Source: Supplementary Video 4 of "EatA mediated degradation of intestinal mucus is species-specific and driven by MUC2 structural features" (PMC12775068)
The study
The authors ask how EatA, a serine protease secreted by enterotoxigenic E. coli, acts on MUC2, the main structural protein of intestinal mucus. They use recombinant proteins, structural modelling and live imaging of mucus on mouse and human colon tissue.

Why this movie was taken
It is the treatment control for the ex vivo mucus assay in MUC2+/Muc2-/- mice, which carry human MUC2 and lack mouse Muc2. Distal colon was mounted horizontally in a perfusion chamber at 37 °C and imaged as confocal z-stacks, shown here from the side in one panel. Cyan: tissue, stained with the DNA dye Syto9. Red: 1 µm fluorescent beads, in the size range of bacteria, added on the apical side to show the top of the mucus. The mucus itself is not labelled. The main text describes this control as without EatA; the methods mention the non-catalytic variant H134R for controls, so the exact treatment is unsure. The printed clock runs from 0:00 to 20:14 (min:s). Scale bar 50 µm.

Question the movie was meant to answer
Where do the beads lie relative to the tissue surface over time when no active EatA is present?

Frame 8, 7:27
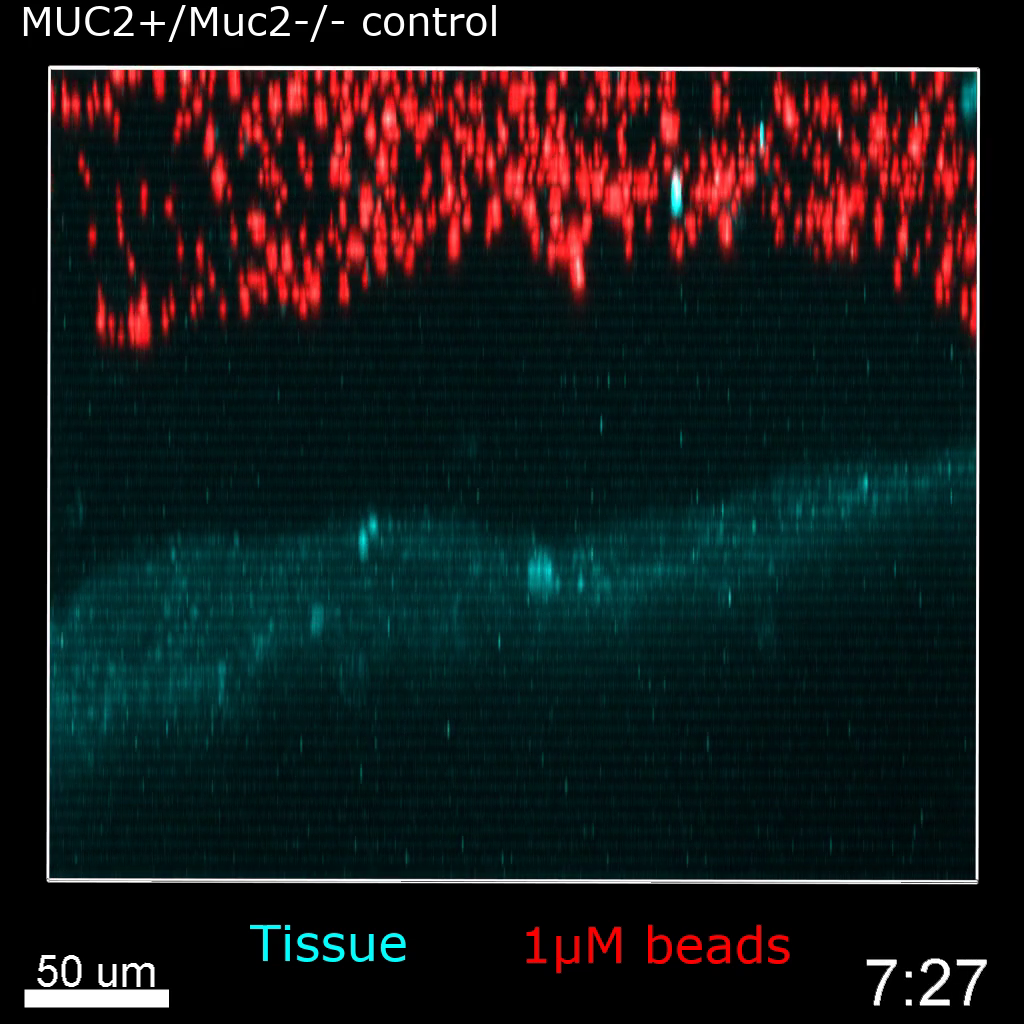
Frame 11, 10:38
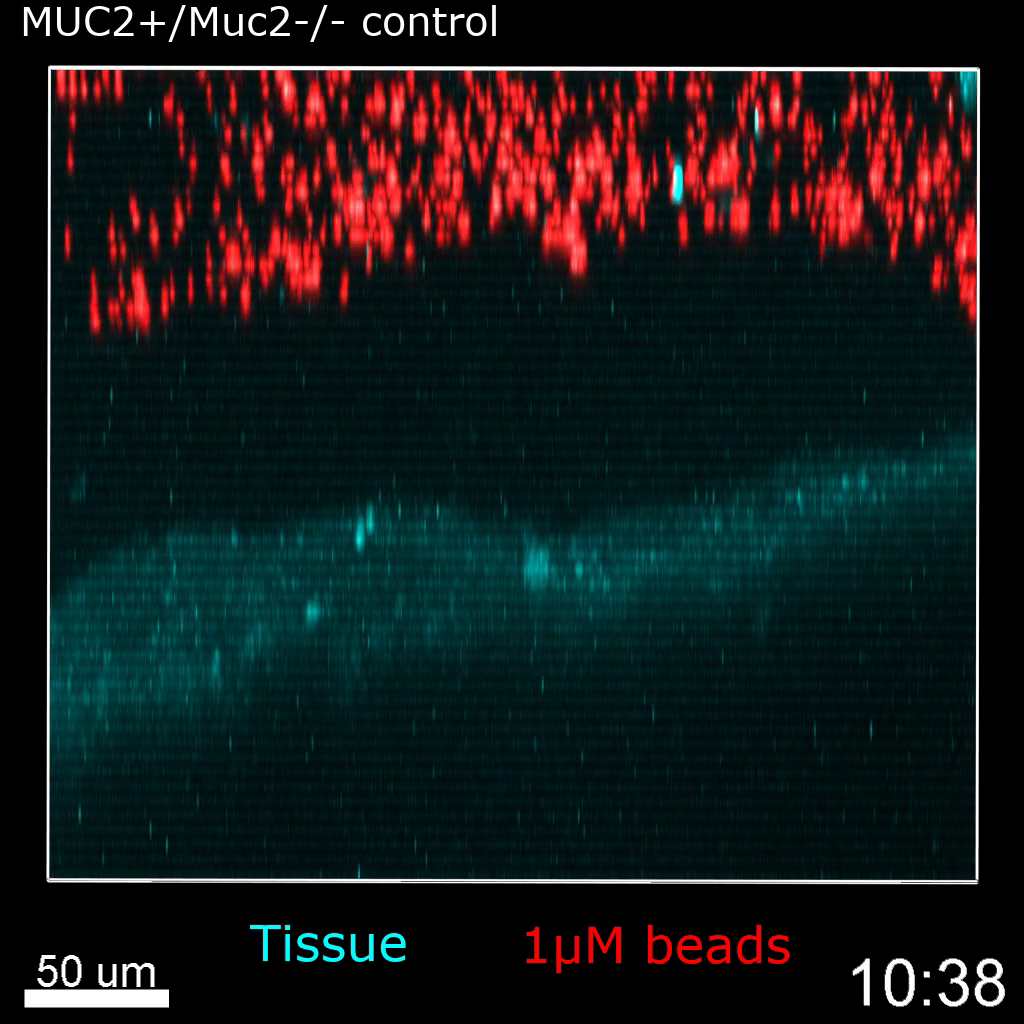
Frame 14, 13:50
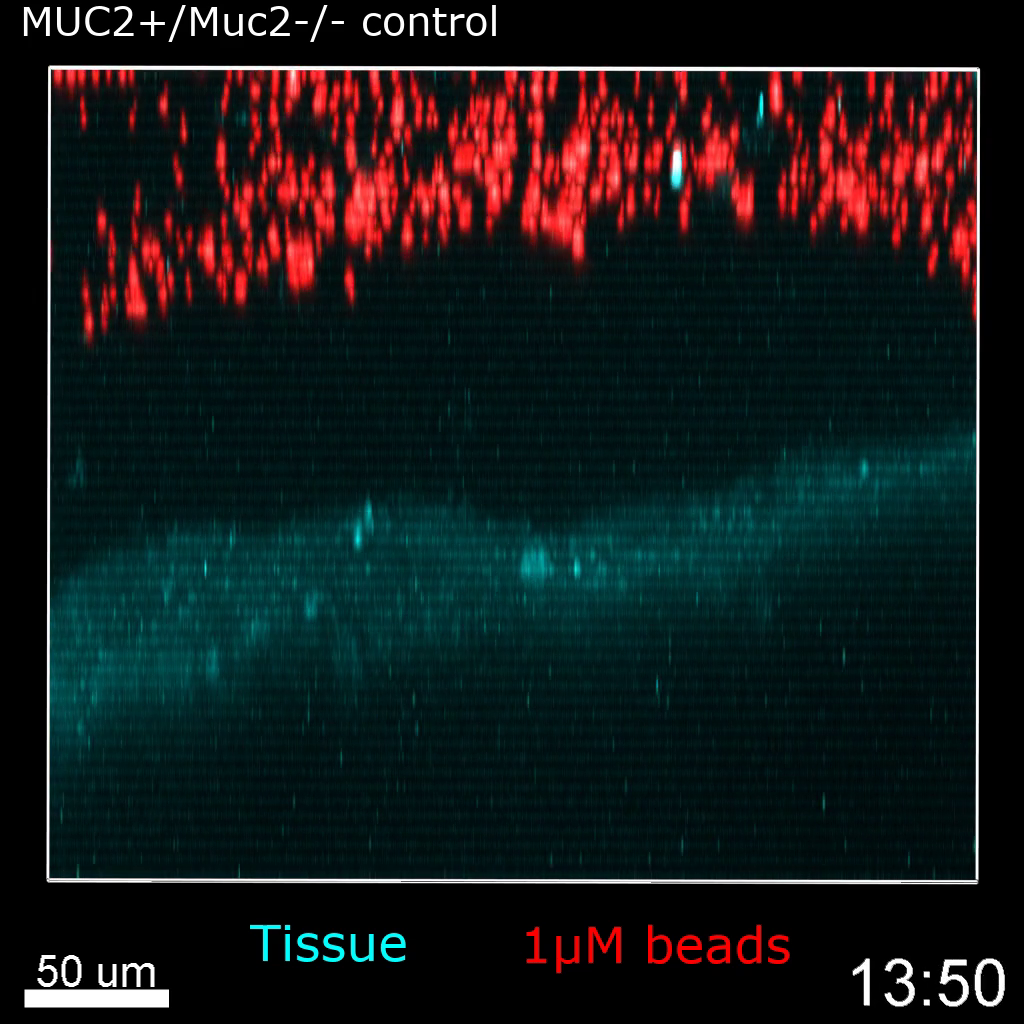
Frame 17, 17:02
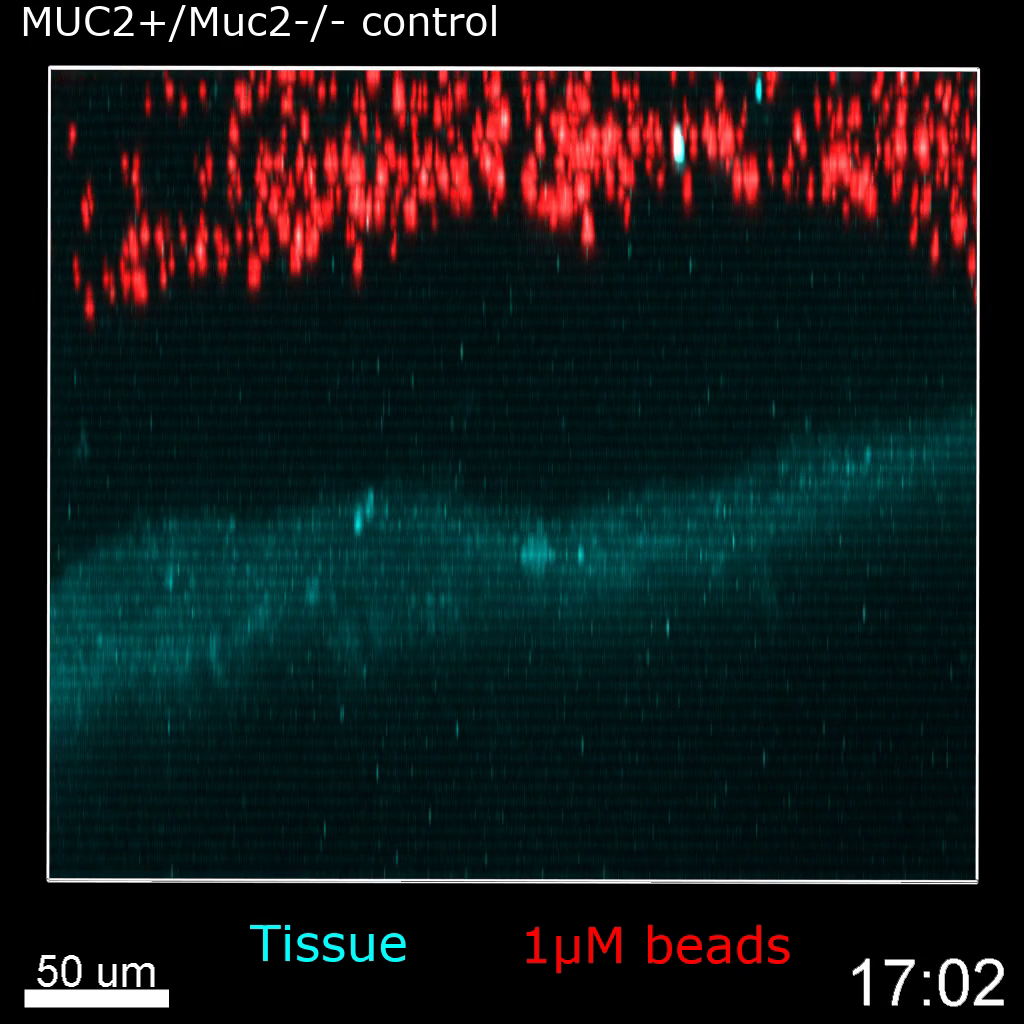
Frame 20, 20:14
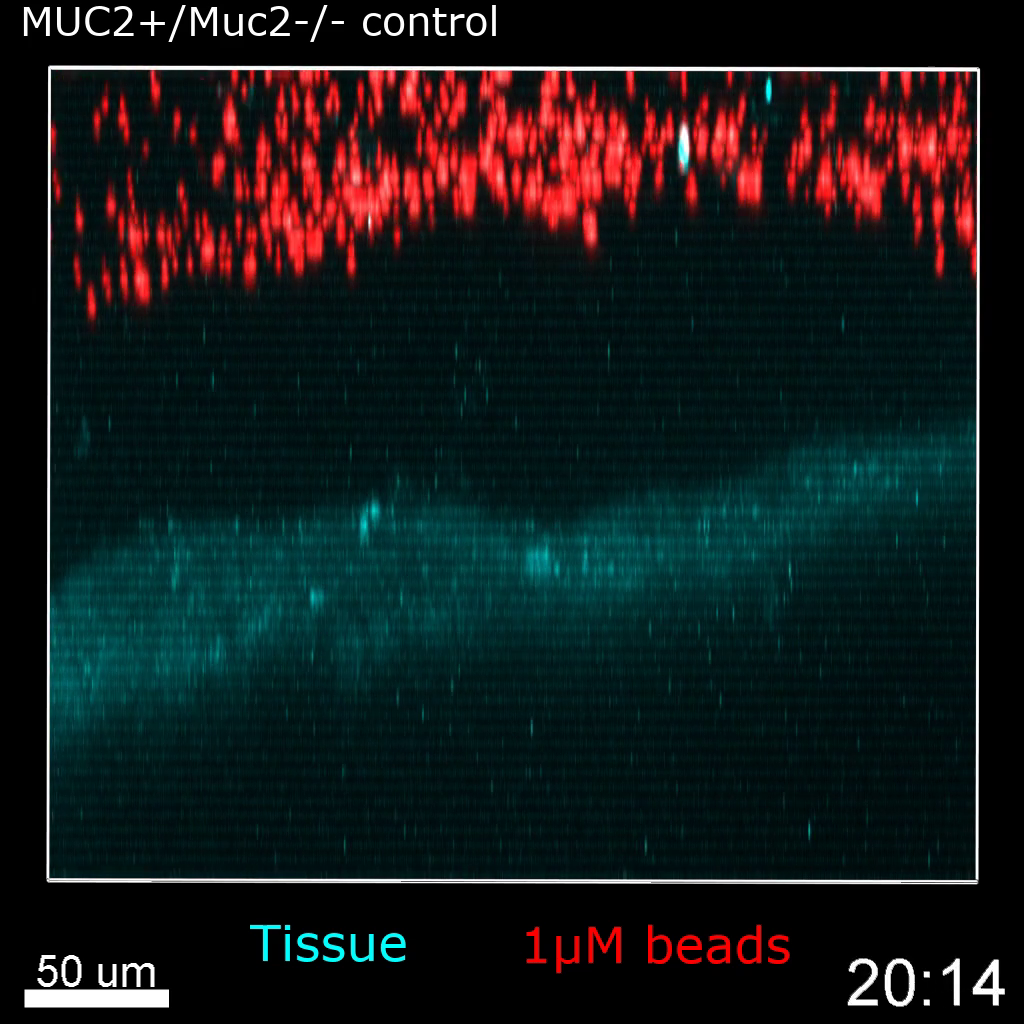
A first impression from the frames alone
Two bodies inside the gel start moving away from the epithelium at about the same time. Seen: both bodies rise roughly in step with the tissue until about 7:27-8:31. Both then keep rising while the mucosa nearly stops, gaining roughly 1 µm per minute on it. They lie about 80-90 µm or more apart laterally, so a shared onset points to the gel rather than to two independent cells. Known: goblet cells renew colonic mucus from below, and growth near 2 µm per minute is reported (PMC11045866, cited in the notes). Inference: MUC2 secretion or swelling beneath the bodies carries them outward, so they could report growth in an unlabelled gel. Recoil of gel squeezed while the tissue was lifting is the main rival, because the onset coincides with the end of fast lifting. Both bodies are faint and the central one is hard to follow late.

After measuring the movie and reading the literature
Two specks in gut mucus drift outward
In one movie of mouse colon, two of two faint DNA-stained specks in the clear mucus gain distance from the gut wall, but they do not start together, and known outward mucus growth is the likeliest, untested cause.

The colon is covered by a clear gel made of the mucin MUC2. In this control movie the gel is unlabelled and seen only as the gap between stained tissue and red beads. The first reader noticed two faint stained specks in the gap and proposed that both begin to leave the epithelium together.

The shared start does not hold: 1 of 2 specks has one. The left speck bends at 5 to 8.5 min. For the central speck a straight line describes the data as well or better; it was already gaining 0.45±0.11 µm per minute. In absolute height, specks and tissue all slow at 5-6.4 min, so the apparent start is mainly the tissue ceasing to lift.

The specks themselves are real. The left can be followed in all 20 frames; the central leaves a continuous streak, weak after about 14 min. Both end farther from the mucosa: 31 to 48 µm, and 22 to 37 µm. After 7:27 they gain 1.57±0.06 and 0.75±0.11 µm per minute.

The likeliest cause is ordinary mucus growth, but this is inferred: neither mucin nor secretion was labelled or blocked. The bead front also recedes after 7:27, at 0.4-0.9 µm per minute. The paper's needle assay implies about 1.2 in these mice, and other explants grow about 2. Recession does not clearly fade, which weighs against recoil without excluding it.

Several measurements go against a gel simply growing as a block. Between 7:27 and 13:50 the specks recede while the gel hardly thickens. The left speck approaches the beads above it all along, and sits over a slope at the edge of a side projection, where depth is unknown. The gap at the right edge narrows by about 12 µm. For the central speck, the gel above it first thins, then thickens; only the net change is nil.

The late timing did not repeat in the one movie that can test it. In Video 1 (wild type with EatA), 2 of 3 specks gain early and then slow, and 1 stays put, although the gel thickens late.

The paper reports mucus growth and appears to plot this movie's thickness (Fig 4D); the passages and figures I read do not mention the specks. The panels of Supplementary Fig 3 were not seen. What is left as new is small: two native specks that can be followed inside the gel. Tracking them in the original z-stacks, with secretion blocked or stimulated, would separate growth from recoil and geometry.

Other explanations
1. Projection or edge geometry (about 25%, chiefly for the left body). For: it lies over a steep slope at the edge of the view, moves about 14 px right while tissue patches move up to 8-20 px left, and its depth is unknown. Against: the 20 µm gain holds with either edge threshold.

2. Recoil of gel squeezed during lifting (about 17%). For: the gap narrows during lifting (left 103 to 87 µm) and later recovers; the central rate could be falling within error. Against: the left rate does not fall, gel thickening speeds up late, and the central body gained while the gap narrowed. Early narrowing could also be beads settling.

3. Active or independent movement: a migrating leukocyte or a shed cell (about 6%). For: rates differ twofold and onsets are not shared. Against: both paths are smooth and outward.

4. Focus drift, scaling or a shifting edge threshold (about 2%). Drift cancels in relative distances; brightening tissue would move the edge outward and reduce the gain.

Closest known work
Nearest: PMC11045866 (opened), mucus growth of about 2 µm/min in mice, attributed to secretion plus swelling, a luminal-directed flow. Same process and similar rate; no object inside the gel is tracked in the passages read.

PMC12775068 (source, opened): Fig 4F gives growth in this genotype, no internal tracers.

PMC4498832 (opened): wild-type explants grow 2.40±0.21 µm/min, constant when unstimulated; surface particles only.

PMC3398881 (opened): new mucin from below replenishes the inner layer within about an hour and can appear as a band inside it; fixed-tissue pulse labelling.

PMC4067517 (opened): flushed explant mucus reforms in about 1 h; monocytes move closer to stem cells; no cell carried through gel in the passages read.

Left as new: only that two native specks can be followed inside the gel in one movie.

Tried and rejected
Patch cross-correlation for height: snaps to the 5 µm z-stripe. A fixed threshold for the mucosa at the left edge: it catches the body itself, so edges were searched below the body. A common onset: not supported for the central body. The gel moving as one block or stretching uniformly: does not fit, since bodies recede at 7:27-13:50 while the gel barely thickens, and the left outer gel shrinks. A repeat in Video 2: its cyan bodies sit at the bead-layer edge. Searches for cells tracked in ex vivo colonic mucus found none.

